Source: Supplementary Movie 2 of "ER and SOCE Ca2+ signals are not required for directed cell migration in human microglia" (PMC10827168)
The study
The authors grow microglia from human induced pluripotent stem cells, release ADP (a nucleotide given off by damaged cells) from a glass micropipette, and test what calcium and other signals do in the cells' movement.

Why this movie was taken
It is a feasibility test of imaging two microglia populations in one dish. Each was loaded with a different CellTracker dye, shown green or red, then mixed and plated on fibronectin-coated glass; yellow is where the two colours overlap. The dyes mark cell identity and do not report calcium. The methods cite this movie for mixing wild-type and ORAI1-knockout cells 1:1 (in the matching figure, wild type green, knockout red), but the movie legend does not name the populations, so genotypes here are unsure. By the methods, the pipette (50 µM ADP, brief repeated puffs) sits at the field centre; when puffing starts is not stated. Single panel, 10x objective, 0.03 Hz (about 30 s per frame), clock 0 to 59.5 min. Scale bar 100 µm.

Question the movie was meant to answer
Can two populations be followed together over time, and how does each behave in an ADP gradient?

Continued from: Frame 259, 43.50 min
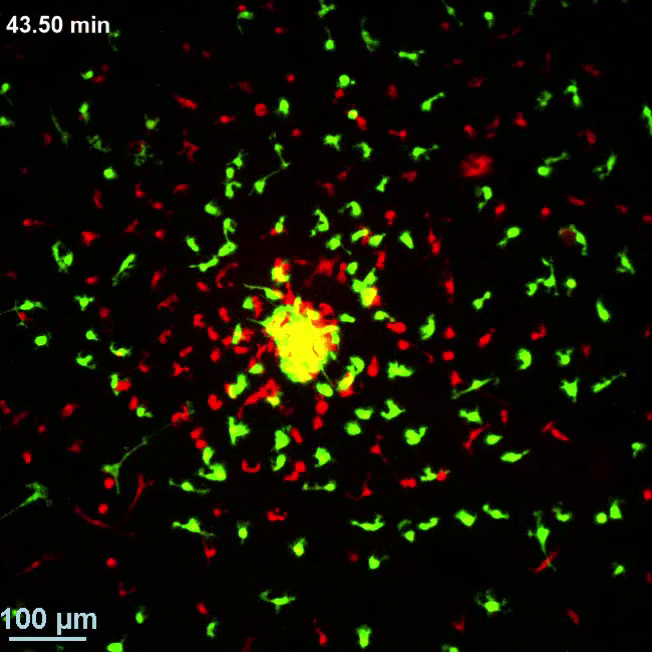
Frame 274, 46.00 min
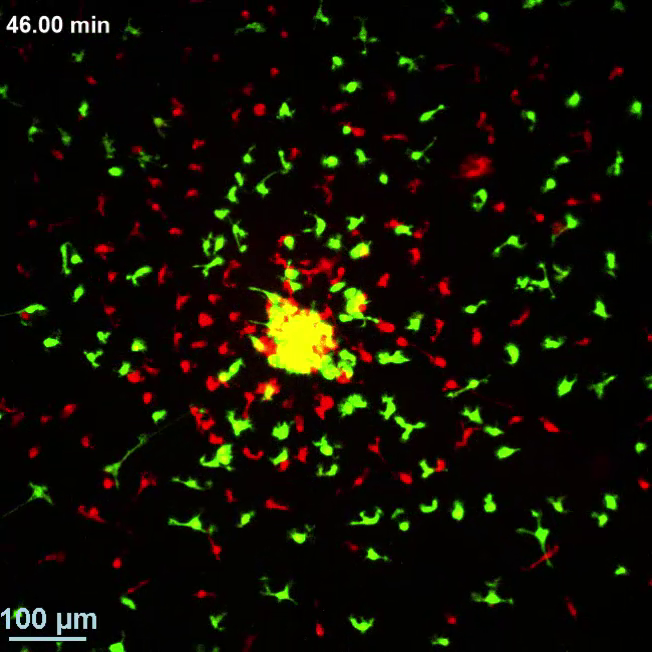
The central microglial aggregate keeps recruiting along its rim, so the smooth oval gives way to a broader, lobed mass. On its left, cells of both identities draw against the flank by about 44.5 min and have largely merged with it by 46 min. At lower right, a loose mixed trio packs within about a minute into a rounded satellite that now touches the mass with its cells still distinguishable. Arrivals probably outpace the smoothing by cortical tension and adhesion, so the earlier rounding was temporary.

The upper-right group moves roughly 20 µm inward while curving around a partner of the other identity; wrapping is possible, uptake unproven. It trails a process outward, suggesting slow release from fibronectin. At lower left of the mass, the single-identity row breaks up, so that link was brief.

Just below, neighbours pair and advance, and cells farther right move 10–20 µm inward, so ADP guidance probably persists. The branched lower-left cell stays anchored, and neither population clearly leads by eye.

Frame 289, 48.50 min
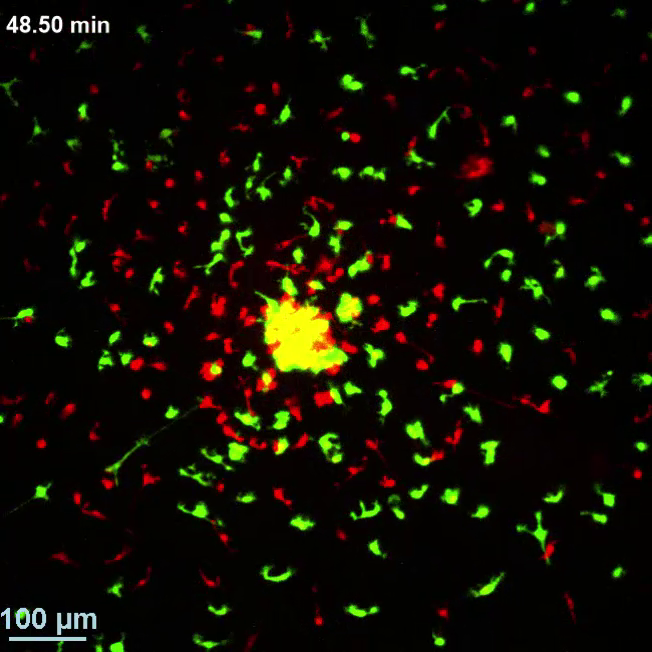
The central microglial aggregate takes in the rounded lower-right satellite. By about 47 min its cells flatten against the mass, and over the next 1.5 minutes they blend into a broad corner lobe as dye overlap spreads. Adhesion and cortical tension probably drive this merging. The satellite at upper right instead withdraws its rightward process and rounds into a compact ball, cells of one identity around another, still separate from the mass, so compaction can precede joining.

Left of and below the aggregate, an elongated shape of one identity divides within about a minute. One part advances roughly 20–25 µm; the other stays ringed by the second identity. Two touching cells parting is likeliest, though the ringed part could be stacked, wrapped or partly engulfed.

Cells above and to the right still move roughly 15–25 µm inward, and a branched cell far below pulls into a crescent as it advances, so guidance probably persists. The branched lower-left cell has not yet moved its body, but its upper process now stretches roughly 135 µm toward the source and thickens at its base while the rear process starts to shorten. Neither population clearly leads by eye.

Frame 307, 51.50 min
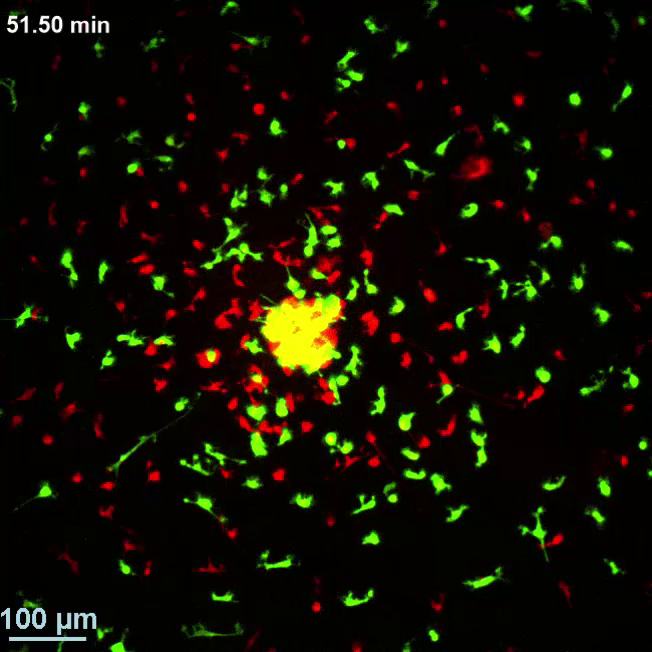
The central microglial aggregate takes in the compact satellite at its upper right, supporting the idea that a group can round up before it joins. The satellite touches the mass by about 49.5 min, blends into an upper-right lobe over the next half-minute to minute, and loses its separate outline. The lower-right lobe meanwhile draws back, leaving a more compact mass. Cell–cell adhesion and cortical tension are probably reshaping it between arrivals.

More cells replace those absorbed. One just right of the mass moves roughly 25 µm inward and stretches along its flank, while a cell above reaches the rim trailing a thin outward process. Farther up and left, cells of one identity link into a branching chain. Below, a curved shape resolves into two neighbours. On the left, a ringed pair slides about 20 µm around the mass without getting closer, still intact; stacking, wrapping and uptake all remain possible.

The branched lower-left cell begins to release its hold: its rear process draws in, and its thickest part shifts into the base of the long upper process. Probably myosin is pulling the body toward adhesions made earlier at the front. Neither population clearly leads by eye.

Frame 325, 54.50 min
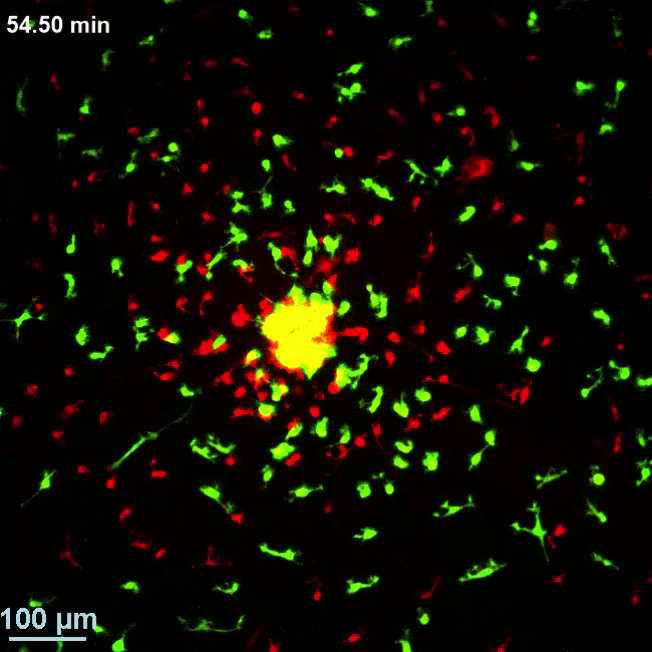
The central microglial aggregate is consolidating more than growing. Its size changes little while its interior dye overlap becomes more uniform, as expected if cells pile more tightly, though bright out-of-focus light could contribute. Arrivals pack at its upper rim, including a cell whose outward process disappears. On the right, a hook-shaped cell reaches the flank with a broad extension by 54.5 min.

Contact does not ensure joining. The cell stretched beside the right flank shifts about 15–20 µm away, elongates, then meets a mixed group at lower right, so adhesion and local crowding probably decide which cells stay. The upper-left chain likewise separates into individual cells, and a link forming below the mass at about 53.5 min soon shortens into a compact group.

In the ringed pair at left, the inner cell now lies at its partner's inward edge, favouring stacking or partial wrapping over complete uptake. Modest inward steps of roughly 10–20 µm continue above and below, consistent with persistent ADP guidance. The branched lower-left cell is now travelling: its rear process is gone and its body, drawn into a spindle, lies roughly 35 µm along its own upper process. Neither population clearly leads by eye.

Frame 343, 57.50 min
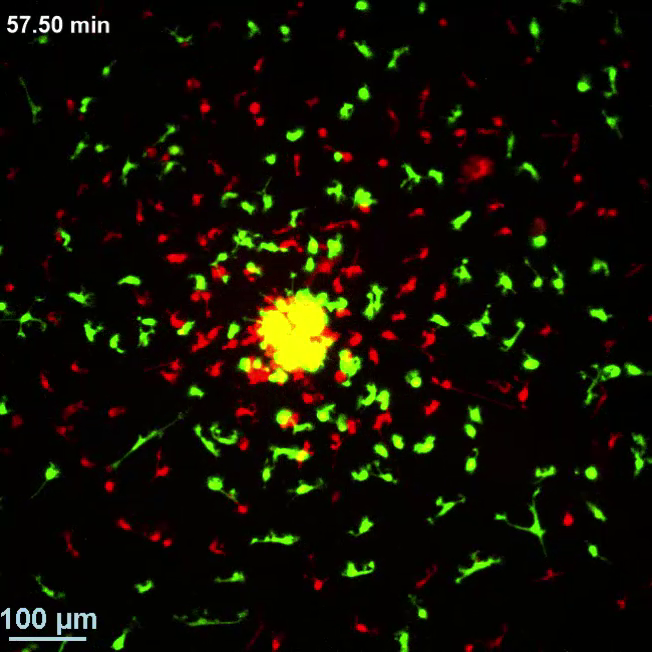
The central microglial aggregate is remodelling its rim while widening only slightly, from about 95 to 100 µm, so it behaves as a cohesive mass exchanging cells rather than a sealed clump. On the left, a large cell reaches the flank and flattens against it by about 56 min. Just below, cells of both identities press together within about 1.5 minutes into a group touching the mass, and at lower right another mixed group pulls in its long arm and rounds up. Cortical tension and cell–cell adhesion probably drive both compactions.

The hook-shaped cell on the right flank withdraws its inner extension by about 56 min and remains just outside as a compact cell, so that contact was reversible.

In the left ringed pair, the inner cell breaks free and advances about 20–25 µm ahead of its partner, arguing strongly against complete uptake there.

Cells below and to the right still step roughly 15–25 µm inward, so ADP guidance probably persists. The branched lower-left cell keeps sliding its body along the upper process, now roughly 45–50 µm from its old site, with a thin tail behind it, as expected if the rear releases last. Neither population clearly leads by eye.

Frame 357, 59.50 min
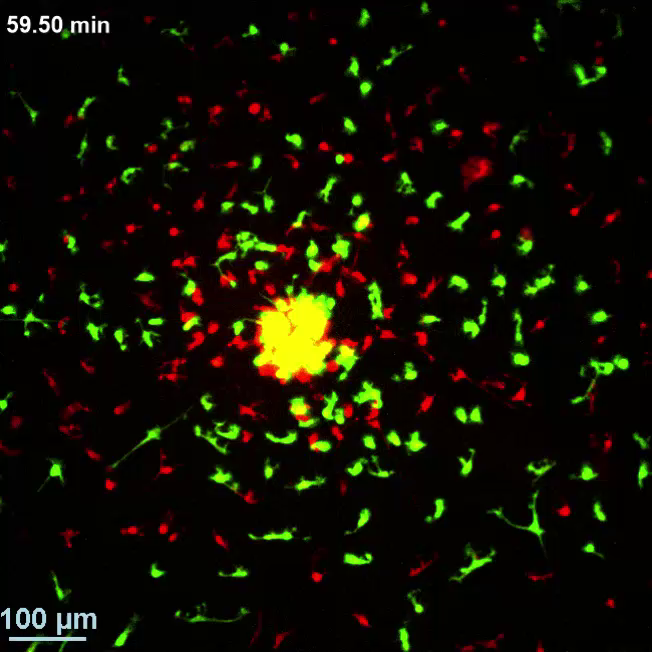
The central microglial aggregate takes in the mixed group that had just touched its lower left. By about 58.5 min that group loses its separate outline, leaving a lobe bordered by cells of one identity. The extension on its upper right is also drawn in, probably by adhesion and cortical tension. The lower-right group stays distinguishable, and the elongated shape beside the right flank still does not join.

Above, a mixed pair advances about 25–30 µm, leaving a rounded neighbour behind. Its dye signals overlap more than before, so stacking, wrapping or uptake are all possible. Two cells at far upper right also meet, so contact still forms away from the source. The branched lower-left cell carries its body to roughly 65 µm along its upper process, its thin tail still reaching the old site.

Over the hour, both populations migrated inward and can be followed as individuals until they pack together, where overlap hides their fates. Outside the aggregate their inward speeds match closely, each averaging about 3.4 µm/min after the first 3 minutes. Any genotype reading still needs confirmed labels, and ADP dependence an unpuffed control.

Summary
Human microglia turn a shared cue, presumably puffed ADP, into directed crawling and then aggregation. From other work, ADP acts through P2Y12/P2Y13 receptors, which guide migration and mobilise calcium (PMC8906810); the identity dyes report neither. At 0 min both populations are scattered, yet cells within about 240 µm of the source already crawl inward at about 3.5 µm/min. Cells 300–430 µm away start abruptly at about 3 min, on all sides. Upper cells lag until about 17 min. Mean inward speed rises from about 2.7 µm/min at 5.5–10 min to about 4 between 26.5 and 38.5 min, then eases to about 3. Two central groups form by 14 min, reconnect by about 29 min, and contract into an overlapping mass about 55–60 µm wide by 34 min. Neighbouring groups merge with it: one on the left by 41 min, one below by 43.5 min and others later. It reaches roughly 95 µm by 46 min and only about 105 µm by the end, while cells keep arriving and some contacts break. Cell–cell adhesion and cortical tension probably compact the mass, while ADP, perhaps with signals relayed between cells, keeps recruiting cells.

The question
Yes for following the populations, outside the aggregate: cells of both identities remain distinguishable for an hour, until overlap hides individuals in the mass from about 34 min. Both behave alike. Compared at matched distance, side and time, their inward speeds differ by about 0.1 µm/min (95% range −0.1 to 0.3) out of about 3.4. The share of each dye's area lying within 250 µm of the aggregate centre rises about 1.6–1.7-fold in both. Both also switch on together far out at about 3 min. In other work, ORAI1 loss abolishes store-operated calcium entry in such cells, and mouse microglia lacking ORAI1 or STIM1 migrate poorly to ATP (PMC8906810). If the figure's labels apply, this dish shows no large loss of inward speed, but genotypes are unconfirmed and this is one dish. The ADP source is not visible and there is no unpuffed control, so ADP dependence is inferred.

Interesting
First, the far cells' sudden start at about 3 min coincides with slowing near the source, from about 3.5 to 2 µm/min by 6–7 min. ADP may have spread outward and flattened or saturated near the pipette; a change in puffing or a relayed signal could also explain it. The timing is sure, the cause is not. A fluorescent tracer with the ADP, a log of puff times and an enzyme that degrades ADP would test it.

Second, some cells sense before they move. The lower-left branched cell keeps its body in place for about 48 min while its process grows to roughly 135 µm toward the source; its rear process then retracts and its body slides roughly 65 µm along that path by 59.5 min. A branched cell at lower right moves its body only about 15 µm but grows two processes, each about 50–60 µm long, on its inward side. I am fairly sure of the body movement, which is continuous from frame to frame; myosin pulling against front adhesions is a guess. Nuclear labelling plus myosin II inhibition would test it. A rounded cell above the centre stays nearly put throughout and could be unhealthy or low in P2Y receptor.

Third, clusters merge and round up like droplets (42–43.5 min), while other contacts break. Adhesion and tension may hold the mass beyond chemotaxis. I am moderately sure of cohesion, less of mechanism. Stopping puffs, blocking integrins or myosin, and confocal imaging would separate cohesion, guidance and uptake.

